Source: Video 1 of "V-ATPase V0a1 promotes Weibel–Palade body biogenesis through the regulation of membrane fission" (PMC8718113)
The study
The authors work with cultured primary human umbilical vein endothelial cells (HUVECs). These cells pack von Willebrand factor into long, rod-shaped secretory granules, Weibel–Palade bodies, which form at the trans-Golgi network. The authors ask where different forms of one proton pump (V-ATPase) subunit, V0a, are found and what they do in making these granules.

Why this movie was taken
Fixed-cell images cannot follow one structure over time, so a living cell was filmed. Green is V0a2-EGFP, one form of the V0a subunit tagged with EGFP. Red is mKate2-Giantin, which marks the Golgi apparatus. Tagged proteins were introduced with lentivirus; no drug or knockdown is mentioned for this movie. Single panel with both colours merged. The printed clock runs from 0:10:00 to 0:45:00, read as h:min:s; about 421 distinct frames suggests roughly 5 s between frames. Scale bar 2 µm. The microscope settings for this movie are not stated.

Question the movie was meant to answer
Where is V0a2-EGFP relative to the Golgi apparatus, and does its distribution change over time?

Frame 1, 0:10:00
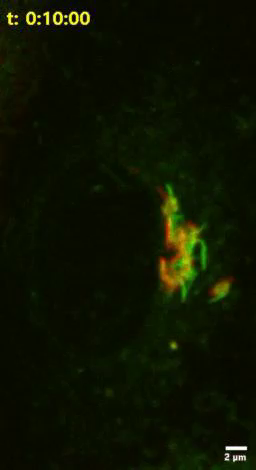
In this endothelial cell the Golgi sits as a compact ribbon beside a large dark area that is probably the nucleus. VWF made in the ER passes through the Golgi stack and, at the trans-Golgi network, is packed into Weibel–Palade bodies. The V-ATPase pumps protons into these compartments, and from other work the falling pH helps VWF multimers assemble and coil into the tubules that give the granule its rod shape. The a subunit, part of the membrane-embedded V0 sector, helps determine where the pump goes, so V0a2-EGFP reports where this form resides, though not whether it is pumping.

At this moment V0a2 is concentrated at the Golgi, with only faint specks elsewhere. It overlaps mKate2-Giantin, a marker of Golgi membranes, but the match is incomplete: Giantin dominates along much of the nuclear edge, while V0a2 extends along the opposite edge, and a separate Golgi element nearby also has a V0a2-rich flank. This offset suggests V0a2 favours the trans side. Several Giantin-poor V0a2 rods, one nearly 3 µm long, lie against or just outside the ribbon. They could be forming Weibel–Palade bodies, but without a VWF label, trans-Golgi tubules or cisternae seen edge-on remain possible. Whether the rods persist, detach or lose V0a2 is what the movie can test.

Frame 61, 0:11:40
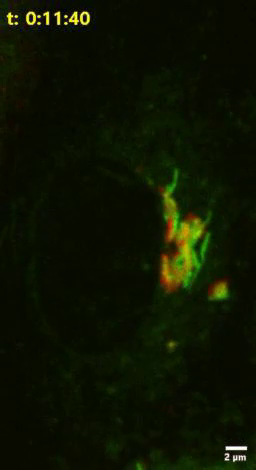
V0a2-bearing membrane is being remodelled quickly at the Golgi edge while the Giantin-rich body holds its general shape. At the ribbon's upper tip, a short V0a2 projection looks folded or looped at 0:10:50. By 0:11:05 it is a straight process about 3 µm long, and it then persists as a shorter, kinked one. Giantin does not visibly extend along it. Extension within about 15 s fits a tubule pulled along microtubules by a motor, or a folded one straightening, though neither motors nor tracks are labelled.

The long lateral rod also persists. Its upper hook onto the ribbon disappears between 0:10:50 and 0:11:05, and the rod then tilts with its lower end toward the ribbon. It may have released one attachment, but it has not clearly left the Golgi.

The looping and kinking suggest soft trans-Golgi membrane in the upper process. They do not exclude a forming Weibel–Palade body, because these granules can bend in living endothelial cells (PMC4022834); the straighter lateral rod remains equally ambiguous.

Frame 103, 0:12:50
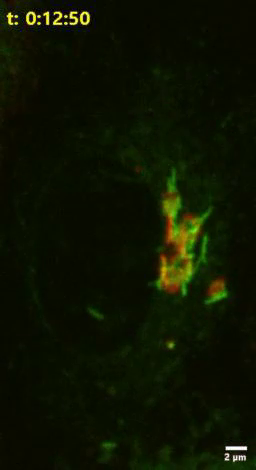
A Giantin-free V0a2 carrier has probably left the Golgi. A thin V0a2 process extends from the ribbon's lower nuclear corner at 0:12:05–0:12:15. At 0:12:25 a short rod lies separate, just beyond that corner. It then advances at every step, at 0:12:30 and 0:12:35, until by 0:12:40 it lies within the nuclear outline, probably above or below the nucleus, as a rod of about 2 µm that stays put through 0:12:50. The run covers about 6 µm in 15 s (0.4 µm/s), slowing toward its end, compatible with motor-driven transport followed by a pause. The unbroken path makes a different rod entering the focal plane unlikely, although the cut itself is not seen, and without VWF its identity as a Weibel–Palade body is unproven.

The long lateral rod still seems tethered: a thin V0a2 strand joins its lower end to the ribbon at 0:12:25–0:12:40. In the separate Golgi element, V0a2 resolves into a straight bar beside a Giantin-rich body, supporting trans-side enrichment; the element may simply have turned edge-on rather than re-sorted its membrane.

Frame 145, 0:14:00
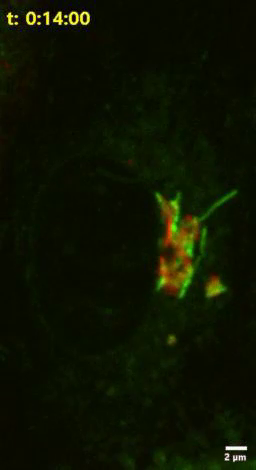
The Golgi is trading one V0a2 tubule for another. The upper process bends, shortens and is gone by 0:13:15, while a process on the outer lobe lengthens from under 2 to about 3 µm in 10 s, hesitates, then reaches about 4 µm by 0:14:00. Giantin does not visibly enter it. This stop-and-go growth from a fixed base fits a trans-Golgi tubule drawn out by motors, though nothing shows it detaching.

The free rod over the nucleus stays put until about 0:13:25 and drifts about 2.5 µm farther from the Golgi by 0:13:40. It then turns round and speeds up, covering about 10 µm in 15 s (0.7 µm/s on average) to end below the ribbon at 0:13:55, beside a small Giantin spot. Reversal along a continuous path is what motor cargo can do, so this carrier is not committed to outward travel.

The lateral rod remains strand-linked. V0a2 and Giantin now form parallel strips in the upper ribbon, while in the separate element they overlap again, supporting the earlier suggestion that its bar reflected orientation, not sorting.

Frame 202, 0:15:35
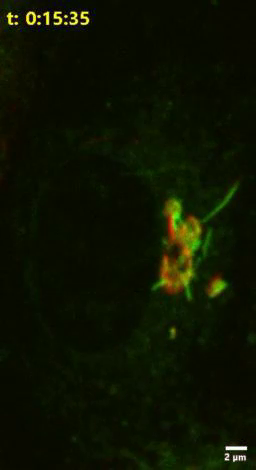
The Golgi sheds V0a2 membrane from both horns at its upper end, and one of the two pieces comes back. The nuclear-side horn has given up a short piece by 0:14:05 and the other horn by 0:14:10, each of a size matching what was lost and without visible Giantin. Successive separation at the tips fits fission of trans-Golgi tubules, with the cuts falling between frames. The first piece runs several micrometres along the nuclear edge until 0:14:30, then reverses, is a curved rod beside the knob at 0:14:40–0:14:45 and is gone by 0:14:55. It may have fused back or left focus. The second moves outward and becomes hard to follow. The knob left behind rounds up, with V0a2 and Giantin overlapping, perhaps as stretched membrane relaxes.

The outer tubule curves at 0:14:05–0:14:10, shortens to a little over 3 µm by 0:14:20, then recovers to nearly 5 µm by 0:15:00 and curves again by 0:15:20, without detaching. It is flexible and still exchanging length with the lobe. The two lower projections also pivot outward. The lateral rod stays beside the ribbon, but its connecting strand becomes hard to trace, perhaps because it is thinning or out of focus.

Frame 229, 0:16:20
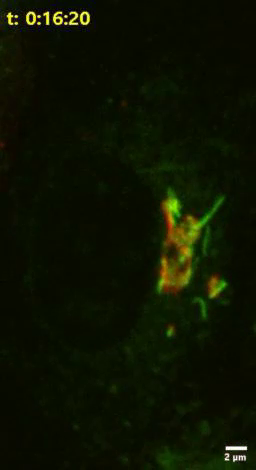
The Golgi has most likely just released a V0a2 carrier. The lower outer projection lengthens from about 2 to 2.5 µm and swings outward, curved and still joined to the ribbon at 0:15:55–0:16:05. By 0:16:10 a hooked piece of similar length, without visible Giantin, lies about 1 µm beyond the corner, and the projection is gone. This continuity and conserved length suggest fission near the base, probably under motor pulling, though the cut falls between frames and a thin link could remain. Its strong bend fits soft trans-Golgi membrane, although Weibel–Palade bodies can bend too.

The outer tubule takes the other course: it straightens, shortens from about 5 to 3.6 µm and brightens at its base, as if retracting into the Golgi. The projection at the nuclear corner also draws in, while the upper knob regains V0a2 and grows a short point. The lateral rod persists without a visible strand, so it may already be free.

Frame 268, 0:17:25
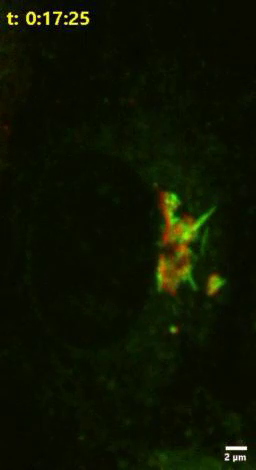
The V0a2 carrier that seemed to leave the Golgi may have returned, so its release is less certain than I suggested. The hooked piece stays put until 0:16:30, curls into an arch by 0:16:40, closes into a small ring by 0:16:45 and is a compact clump by 0:16:55. At 0:17:05 a curved V0a2 process joins the ribbon at the same corner, at 0:17:10 an arch again lies loose just outside, and by 0:17:15 a process is joined once more; it then swings outward, about 2 µm long. This alternation suggests one piece of membrane that is repeatedly caught and let go, or that hangs on a link too thin to see. Alternatively, it left focus while a new tubule grew. Folding into a ring within about 15 s goes well beyond the bending expected of a granule packed with stiff VWF tubules and fits soft trans-Golgi membrane, perhaps after motor tension was lost.

The outer tubule keeps retracting slowly, from about 3.5 to under 3 µm, mostly in the last 10 s. The lateral rod stays beside the ribbon with little change in shape, making it the best remaining candidate for a stiffer, forming granule.

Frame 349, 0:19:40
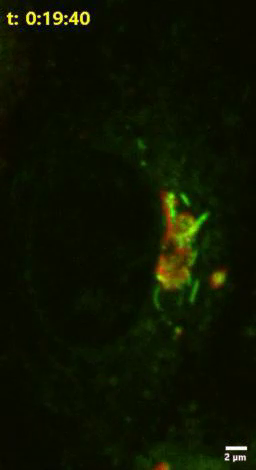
The separate Golgi element now gives up its V0a2 bar as a free rod. Until 0:18:15 the bar lies along the element's flank; at 0:18:20 a rod projects from it, and by 0:18:25 the rod is free, without visible Giantin. V0a2 in the element falls by about 40% in those 10 s while its Giantin barely changes, so the bar itself probably left. The rod moves about 2.5 µm toward the ribbon's lower end, then turns from broadside to nearly upright by 0:19:10, staying straight at roughly 2–2.5 µm. It suits a stiff, forming Weibel–Palade body better than the lateral rod, which curves and fades, though a taut trans-Golgi carrier remains possible without VWF.

Other sites are active too. At 0:18:00 a piece of about 1 µm lies beyond the tip of the outer tubule and fades by 0:18:20; the tubule stops retracting. The upper knob extends a thin V0a2 process along the nuclear edge at 0:18:55–0:19:05, and specks appear beyond it, probably shed from its tip. A side projection there is a separate rod of about 1 µm by 0:19:20, fitting fission. The nuclear-corner process, about 2 µm by 0:18:15, vanishes at 0:18:20, regrows by 0:18:55 and is curved by 0:19:40. Most V0a2 stays at the Golgi.

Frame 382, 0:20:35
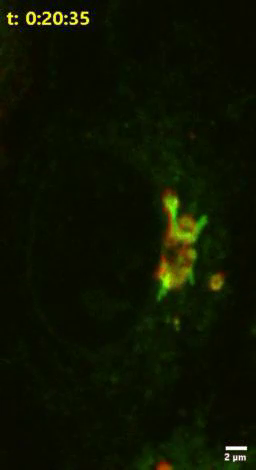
The Golgi is now drawing V0a2 membrane back in more than it is sending it out. The process at the nuclear corner first grows to about 3.5 µm, brightening and curving by 0:20:00. At 0:20:05 its base lies beside a short stub; at 0:20:10 two parallel V0a2 strands hang from the corner, and by 0:20:15 they form one thicker, blunt process, shrinking to about 2 µm with a brighter base. This fits a tubule that was briefly cut, slid alongside its stub and refused, or one that folded back after losing motor tension. The outer tubule also shortens, from about 3 to 2.4 µm.

The upper small rod does depart, moving about 2.5 µm from the knob by 0:20:15 before fading, probably out of focus.

The stiff free rod meets a ribbon projection at 0:19:50, forms a V with it at 0:19:55 and is gone by 0:20:00, when only the projection remains. It may have docked, merged or left focus, so its candidacy as a forming Weibel–Palade body cannot be tested further.

In the upper ribbon, V0a2 now forms a continuous cup around a Giantin-rimmed body and runs into the outer tubule, supporting a shared trans-side compartment from which tubules emerge.

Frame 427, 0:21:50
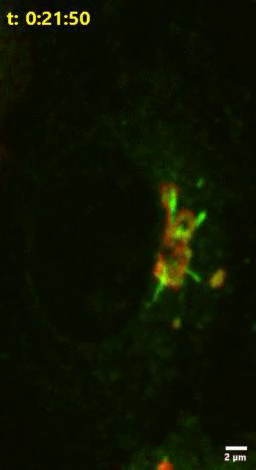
The Golgi has stopped drawing V0a2 membrane in and is extending it again. The stub at the nuclear corner keeps its length until about 0:21:25, then thins and draws out a faint tail, reaching about 3 µm by 0:21:50. Thinning during lengthening suggests a tubule being stretched, probably by motors, rather than a granule of fixed shape. The lower outer projection swings away from the ribbon, arches at 0:21:15–0:21:25 and then straightens at about 1.5 µm, pivoting on an attached base. The outer tubule stays about the same length, but by 0:21:50 its tip is brighter and its base dimmer. This could precede fission, or the base may have left focus.

In the upper knob, V0a2 gathers by 0:21:15 into a bar beside the Giantin-rich membrane. Reorientation may contribute, but the pattern again fits trans-side enrichment. A V0a2 rod is visible beyond the knob only at 0:20:50–0:20:55, and a smaller carrier appears in the same area at 0:21:20 and drifts little; neither is seen leaving the Golgi, so both may have entered focus there.

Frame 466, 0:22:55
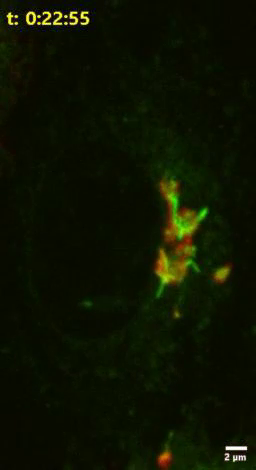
The Golgi has probably released a V0a2 carrier from the tip of the nuclear-corner process. At 0:21:55 a short piece lies crosswise at the tip of the stretched tail; at 0:22:00 the process is a blunt stub about 1 µm shorter, and a rod of about 1 µm without visible Giantin lies 3 µm beyond the old tip. It travels another 3 µm by 0:22:10, then stays put. That run, about 0.3–0.5 µm/s and then an abrupt stop, suggests motor transport followed by a pause. The cut falls between frames, but the continuous path makes tip fission the likeliest origin. A faint streak behind the rod could be a membrane tail or motion out of focus. Without VWF, its identity stays open.

The outer tubule did not sever: V0a2 refills its base by 0:22:25, so its dim base was probably no prelude to fission. It briefly puts out a fine tip, gone by 0:22:55. V0a2 now runs continuously from it through the cup to the upper knob, supporting a shared trans-side compartment. The lower outer projection kinks by 0:22:55, so it is flexible.

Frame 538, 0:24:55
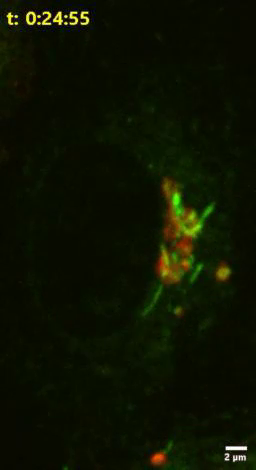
The Golgi has released another V0a2 carrier and probably taken an earlier one back. The lower outer projection is still bent and attached at 0:23:15. By 0:23:35 a straight rod of similar length, about 2 µm and without visible Giantin, lies about 1 µm outside the ribbon, fitting fission. It stays there, bends by 0:24:15, is a small ring by 0:24:35, and is a straight rod again by 0:24:55. If this is one carrier, it is soft membrane repeatedly tensed and relaxed; closing into a ring would be hard for a granule packed with stiff VWF tubules.

The carrier parked over the nucleus leaves after 0:23:25 and by 0:23:30 lies about 4 µm nearer the Golgi. It then creeps toward the nuclear-corner process, reaches its side by 0:24:10, and by 0:24:15 a second strand lies alongside that process. The process then lengthens from about 2 to over 3 µm, with a faint base. This approach makes docking or fusion likely, but stretching alone would also explain the lengthening.

The outer tubule extends modestly. V0a2 in the upper ribbon condenses into a bright bar, perhaps by reorientation.

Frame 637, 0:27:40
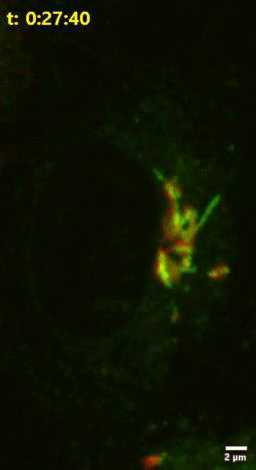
Two V0a2 structures outside the Golgi rejoin it, and the corner one is then almost completely reabsorbed. At 0:25:00–0:25:10 the nuclear-corner tubule, about 3 µm long, lies roughly 1 µm beyond the ribbon, with V0a2 in the gap close to background; by 0:25:20 it reaches the ribbon again. It was either cut and refused, or stayed on a thread too thin to see and was reeled in. It then shortens, kinking at 0:25:35, to about 2 µm by 0:26:15 and is only a stub by 0:26:20, as V0a2 brightens along the adjoining ribbon edge. Tip-to-base loss with gain at the base fits retraction into the Golgi, though reorientation could add to the brightening.

The free lower rod folds into a V whose ends meet the ribbon at 0:25:05, then tightens into a small hook by 0:25:25. This sequence favours refusion over loss of focus.

The outer tubule behaves independently, extending to nearly 5 µm by 0:26:45 and then drawing back to about 4 µm, still attached. A new V0a2 process sprouts from the upper knob by 0:27:15 and lengthens to over 1 µm, while the bar below it fades into the ribbon.

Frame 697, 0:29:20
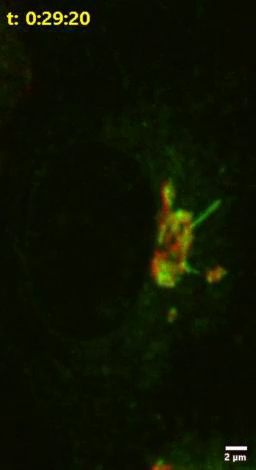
The Golgi is holding its V0a2 membrane mostly in place, with small tubules growing and collapsing and one likely small release. The new process at the upper knob lies along the knob's nuclear side by 0:27:45, points outward again at 0:27:55 and is gone at 0:28:00, when a V0a2 strip appears lower on the same side of the ribbon. Absorption into the ribbon is likelier than escape, though turning of the ribbon could also expose such a strip.

At 0:28:40 the outer lobe puts up a V0a2 process of about 1 µm. By 0:28:50 it is gone and a rod of similar length, without visible Giantin, lies about 2 µm away beside the upper knob, where it is lost by 0:29:05. This fits release of a small carrier, which then fused or left focus.

The outer tubule shortens from about 3.5 to 3 µm by 0:28:45, then recovers its length by 0:29:05 at a shallower angle, as if membrane slipped back and was drawn out again under renewed motor tension. The lower outer projection becomes a tapered spike of about 1.5 µm, still attached.

In the lower ribbon, the V0a2 strip left after the corner tubule retracted broadens into a patch. Retracted membrane may be spreading, but the ribbon turning would look similar.

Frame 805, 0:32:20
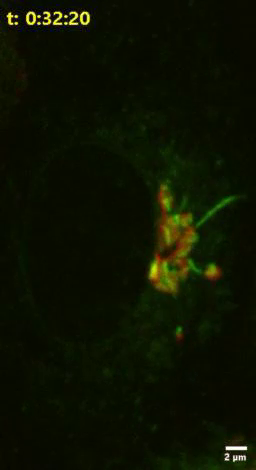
The Golgi is still extending V0a2 membrane without a clear release. The outer tubule dips to about 3 µm at 0:29:50, holds near 4 µm until 0:31:50, then bends and reaches at least 5 µm with a fine, faint tip. A thinning tip on an anchored base fits a motor pulling at the end.

The lower outer projection lengthens and curves until it almost meets the separate Golgi element. It could become a membrane bridge, as tubules join Golgi stacks in other cells, but contact may be only apparent in projection.

The small Golgi element below moves about 2 µm away and then stalls. V0a2 occupies its ribbon-facing end and Giantin the other, even at rest, so it is probably a polarised mini-stack, strengthening trans-side enrichment.

In the lower ribbon, the broad V0a2 patch resolves into two bars by 0:31:20, then brightens at the nuclear edge. This favours my turning explanation over spreading of retracted membrane.

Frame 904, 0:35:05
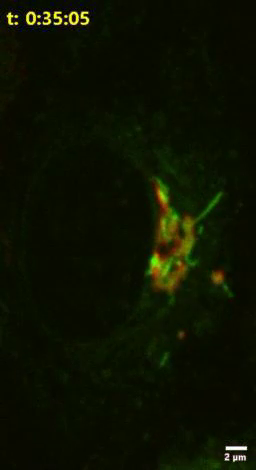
The Golgi loses visible contact with its outer tubule and then regains it, while releasing V0a2 at other sites. At 0:32:55–0:33:10 the tubule, 4–5 µm long, lies about 1 µm beyond the lobe, with V0a2 in the gap close to background. By 0:33:15 it touches the lobe again, and by 0:33:20 it is under 3 µm with a brightening base. A cut followed by refusion, or recoil along a thread too thin to see, would both fit.

A process rising from the outer lobe beside the upper knob is a free rod by 0:32:25; it travels more than 10 µm outward by 0:33:30, then turns sideways and slightly back, as motor cargo can. At 0:34:10 the knob's tip bears a short V0a2 process, and by 0:34:20 a separate speck lies beyond it. A tubule of over 3 µm at the ribbon's lower end is replaced at 0:34:50 by a stub and a rod, which moves nearly 4 µm past the former tip. These fit fission, though no cut is visible. The separate element carries a Giantin-poor V0a2 process on its far side by 0:35:05.

Below, V0a2 separates from the small Giantin spot between 0:32:30 and 0:32:35, moves about within 2 µm of it and is gone by 0:33:00 while Giantin remains. A polarised mini-stack shedding its V0a2 end fits best.

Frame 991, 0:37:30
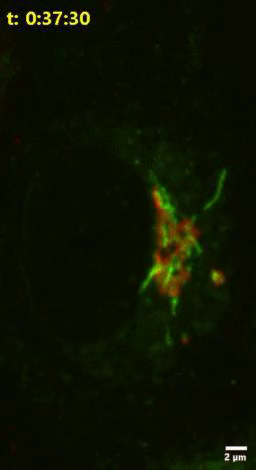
The Golgi has probably released its long-lived outer tubule, for the second time losing visible contact with it. The tubule is still straight at 0:36:40, though its base is faint. A gap opens by 0:36:55 and widens, and by 0:37:30 a curved V0a2 carrier of 4–5 µm, without visible Giantin, lies more than 1 µm beyond a short stub. Near-base fission fits, and the new bend suggests a soft tubule with slack. Because an earlier gap closed within seconds, a link too thin to see could remain.

Meanwhile the nuclear-corner tubule regrows to over 2 µm as the bright V0a2 patch behind it thins into a continuous strip, so this edge probably supplies its membrane. The lower outer hook gives way to a free arc at 0:35:55, and attached processes are nearby again from 0:36:00; refusion or new growth would both fit. The lower free rod moves about 2 µm back toward the Golgi, mostly by 0:36:15, then stops, so carrier travel is not only outward.

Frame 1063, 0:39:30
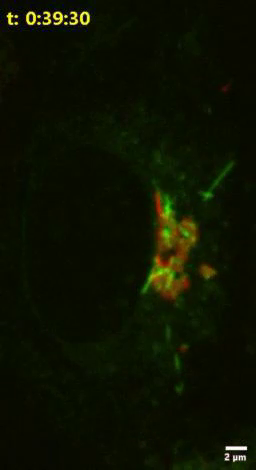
The Golgi is sending out V0a2 carriers from three sites. The outer carrier was not yet free at 0:37:30, as I had suggested: a fine V0a2 strand joins it to the lobe at 0:37:50 and faintly at 0:38:10, then disappears by 0:38:15. Afterwards the carrier moves about 1 µm outward and straightens, keeping near 4–5 µm, as if pulled by motors once its tether broke. Its earlier bend therefore does not show release from tension. The short V0a2 crosspiece at its inner end by 0:39:30 could be recoiled membrane or a second carrier.

The lower process is free by 0:37:55 and slides alongside the rod already parked below the ribbon; by 0:38:30 three V0a2 pieces lie in a file reaching 8 µm from the ribbon, then mostly stall. The alignment suggests a shared microtubule track. Beyond the upper knob, a fragment separates at 0:38:10 and moves step by step away, about 4 µm farther out by 0:38:30.

In the outer lobe, V0a2 now forms a core inside a Giantin rim, probably a stack turned face-on, while the nuclear-corner tubule stays anchored.

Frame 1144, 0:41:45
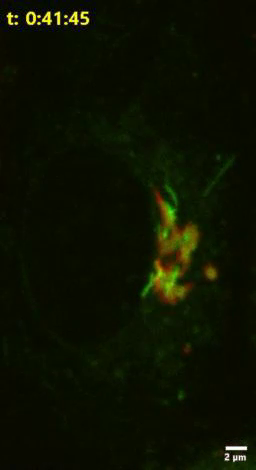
The Golgi is forming a new V0a2 tubule at its upper knob while carriers released earlier stay parked, return or disappear. V0a2 there is a compact tuft until 0:40:15, splays into prongs by 0:41:00, and by 0:41:45 one has become a thin arc of about 2 µm, without visible Giantin and still apparently joined at its base. This fits a tubule drawn from the V0a2-rich trans-side compartment, its curve suggesting soft membrane.

The outer carrier's crosspiece swings into line by 0:40:15, making a file of nearly 6 µm, then only a straight rod of about 4.5 µm remains. That fits recoiled membrane pulled taut and drawn in, though a second carrier could have left. The rod then stays in place and dims. The nuclear-corner tubule stays anchored and bright, so bleaching alone is unlikely; the rod is probably leaving focus, but losing V0a2 while maturing is possible.

In the lower file, the innermost piece drifts toward the ribbon from 0:40:40. By 0:41:10 a V0a2 rod touches the ribbon's lower end and by 0:41:15 it is gone, so at least one carrier has probably come back and fused. The middle piece is also missing by then, while the farthest barely moves.

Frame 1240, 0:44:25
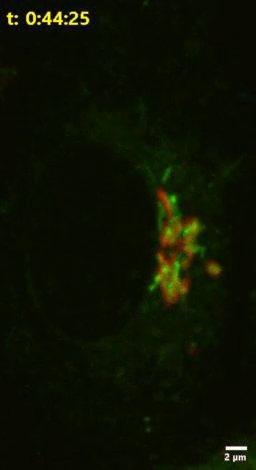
The Golgi releases a V0a2 carrier from its upper knob, takes it back and releases another. The arc there straightens by 0:42:10 and is a free rod without visible Giantin by 0:42:15. It reaches a few micrometres out, turns, and slides back along the nuclear edge from 0:42:25, arriving on the nuclear side of the upper Giantin strip by 0:42:50. A fainter rod on the same edge also converges on the knob by 0:43:00. A new process then grows, and by 0:44:20–0:44:25 a rod of about 1.4 µm is separate. The knob can thus lose, regain and lose membrane within about two minutes, though cuts and fusion are unseen.

V0a2 lines the nuclear side of the upper Giantin strip by 0:43:05. Part was there before, but the returning rod settles into line with it, so adjacent carriers and tubules can explain this without a truly two-sided Golgi stack. The nuclear-corner tubule retracts from over 2 to about 1 µm. A V0a2 process from the separate element spans most of the way to the outer lobe at 0:42:30–0:43:00, is a free fragment from 0:43:10, and becomes a hook on the lobe by 0:44:15, so membrane may pass between them.

The outer rod stays straight and nearly fades away in place; focal drift, bleaching or V0a2 loss remain possible, and VWF is needed to identify it.

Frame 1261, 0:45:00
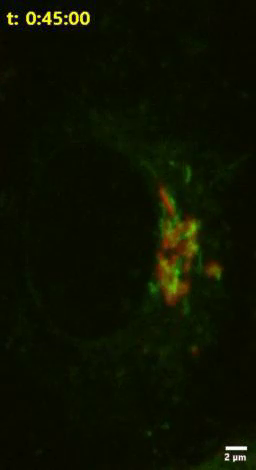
The Golgi ends the movie still remodelling V0a2 membrane. The rod beyond the upper knob swings broadside, moves nearly 2 µm away from the nucleus in 10 s and then parks, still without visible Giantin. This supports a free carrier, probably moved by motors. The outer-lobe hook thins into a strand of about 2 µm reaching toward the separate Golgi element, where V0a2 shifts to one corner. A lasting bridge is not established.

The nuclear-corner tubule swings, crumples by 0:44:55 and becomes a dim clump with a gap from the ribbon, so it may have collapsed after losing its attachment. V0a2 on the nuclear side of the upper Giantin strip also fades while it persists outside, making a transient adjacent tubule or ribbon turning likelier than a lasting two-sided arrangement. Both readings are weakened because V0a2 over the whole ribbon drops by about 15% between 0:44:50 and 0:44:55, more than Giantin does, probably a change of focus.

Across the movie, V0a2 remains mainly Golgi-associated while changing tubules and carriers repeatedly leave, retract or return. Without VWF, Weibel–Palade body identity remains unproven, and pump activity was not measured.

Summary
The Golgi holds most of this cell's visible V0a2 throughout, while V0a2-bearing membrane repeatedly leaves its edges and often comes back. VWF passes through this organelle and is packed at the trans-Golgi network, where, from other work, V-ATPase acidification helps it coil into rod-shaped granules. Around the ribbon, 76–86% of the brighter V0a2 in sampled frames overlaps the Giantin-marked area; the rest lies mainly in Giantin-poor processes. One tubule grows from the outer lobe to about 4 µm by 0:14:00, lengthens and shortens for over 20 minutes, loses visible contact at 0:32:55–0:33:10, rejoins, and detaches by 0:38:15. The nuclear-corner tubule shows a similar gap at 0:25:00–0:25:10, is a stub by 0:26:20, regrows by 0:37:30 and collapses by 0:44:55. The clearest release is at 0:18:15–0:18:25, when the separate Golgi element loses about 40% of its V0a2, but almost no Giantin, as a rod departs. Carriers run at up to about 0.7 µm/s, pause and reverse; probable returns occur near 0:14:50, 0:24:10, 0:25:05, 0:41:10 and 0:42:50. Motor pulling, fission, refusion and retraction explain this best, but motors and tracks are unlabelled and cuts fall between frames.

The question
The movie answers the question partly. Location at Golgi scale is clear: V0a2-EGFP stays mainly with the Giantin-marked ribbon from 0:10:00 to 0:45:00, often beside Giantin rather than matching it. The distribution does change locally: Giantin-poor V0a2 processes extend, retract, separate and return, as at 0:14:05–0:14:50, 0:18:15–0:18:25 and 0:42:15–0:42:50. Bulk relocation away from the Golgi is not seen. The ratio of V0a2 to Giantin falls modestly late on, which bleaching or focus could explain. The offset suggests trans-side enrichment, but ribbon turning and the lack of a trans-Golgi marker leave this unproven. Without VWF, the rods cannot be called Weibel–Palade bodies, although V0a2 was enriched in proteomics around Weibel–Palade-body Rab proteins (PMC9242466). In the study's control movie, P-selectin-marked granules fill the cytoplasm, whereas few V0a2 rods lie far from the Golgi here; most peripheral granules may therefore carry little V0a2, if this cell has them. This is one cell expressing tagged protein, and pumping was not measured.

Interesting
1. Release and return recur at the same few ends: the upper knob, the outer lobe and two lower corners. In HeLa cells, RAB6 carriers leave Golgi extremities at stable hotspots, and fission needs myosin II and the kinesin KIF20A; blocking either leaves long attached tubules (PMC5665954). V0a2 tubules may use similar sites. The recurrence is clear; the cause is a guess. Image microtubules alongside V0a2, then acutely inhibit each motor.

2. Gaps at the tubule base can close again within about 25 s (0:25:00–0:25:20, 0:32:55–0:33:15). Either cut tubules refuse, or a thread too thin to see holds them. I am confident of the gaps, not of the mechanism. Photobleaching the detached-looking piece would test continuity with the ribbon.

3. Giantin signal on the outer tubule is only about one-sixth of that on the ribbon, even where V0a2 is strong, suggesting sorting at the base or origin from Giantin-poor membrane. Some of this faint signal may be spill-over, so use super-resolution imaging with TGN46 and a second cisternal marker.

4. Many carriers bend, and some close into rings, yet the rod near 0:19:00 turns while straight and the outer rod stays straight as it dims after 0:40:15. Bending alone does not exclude Weibel–Palade bodies, which can flex in live cells (PMC4022834). Soft carriers and VWF-stiffened granules may coexist, with low confidence. Test with volumetric imaging of VWF, V0a2 and a pH sensor, comparing VWF-depleted cells.

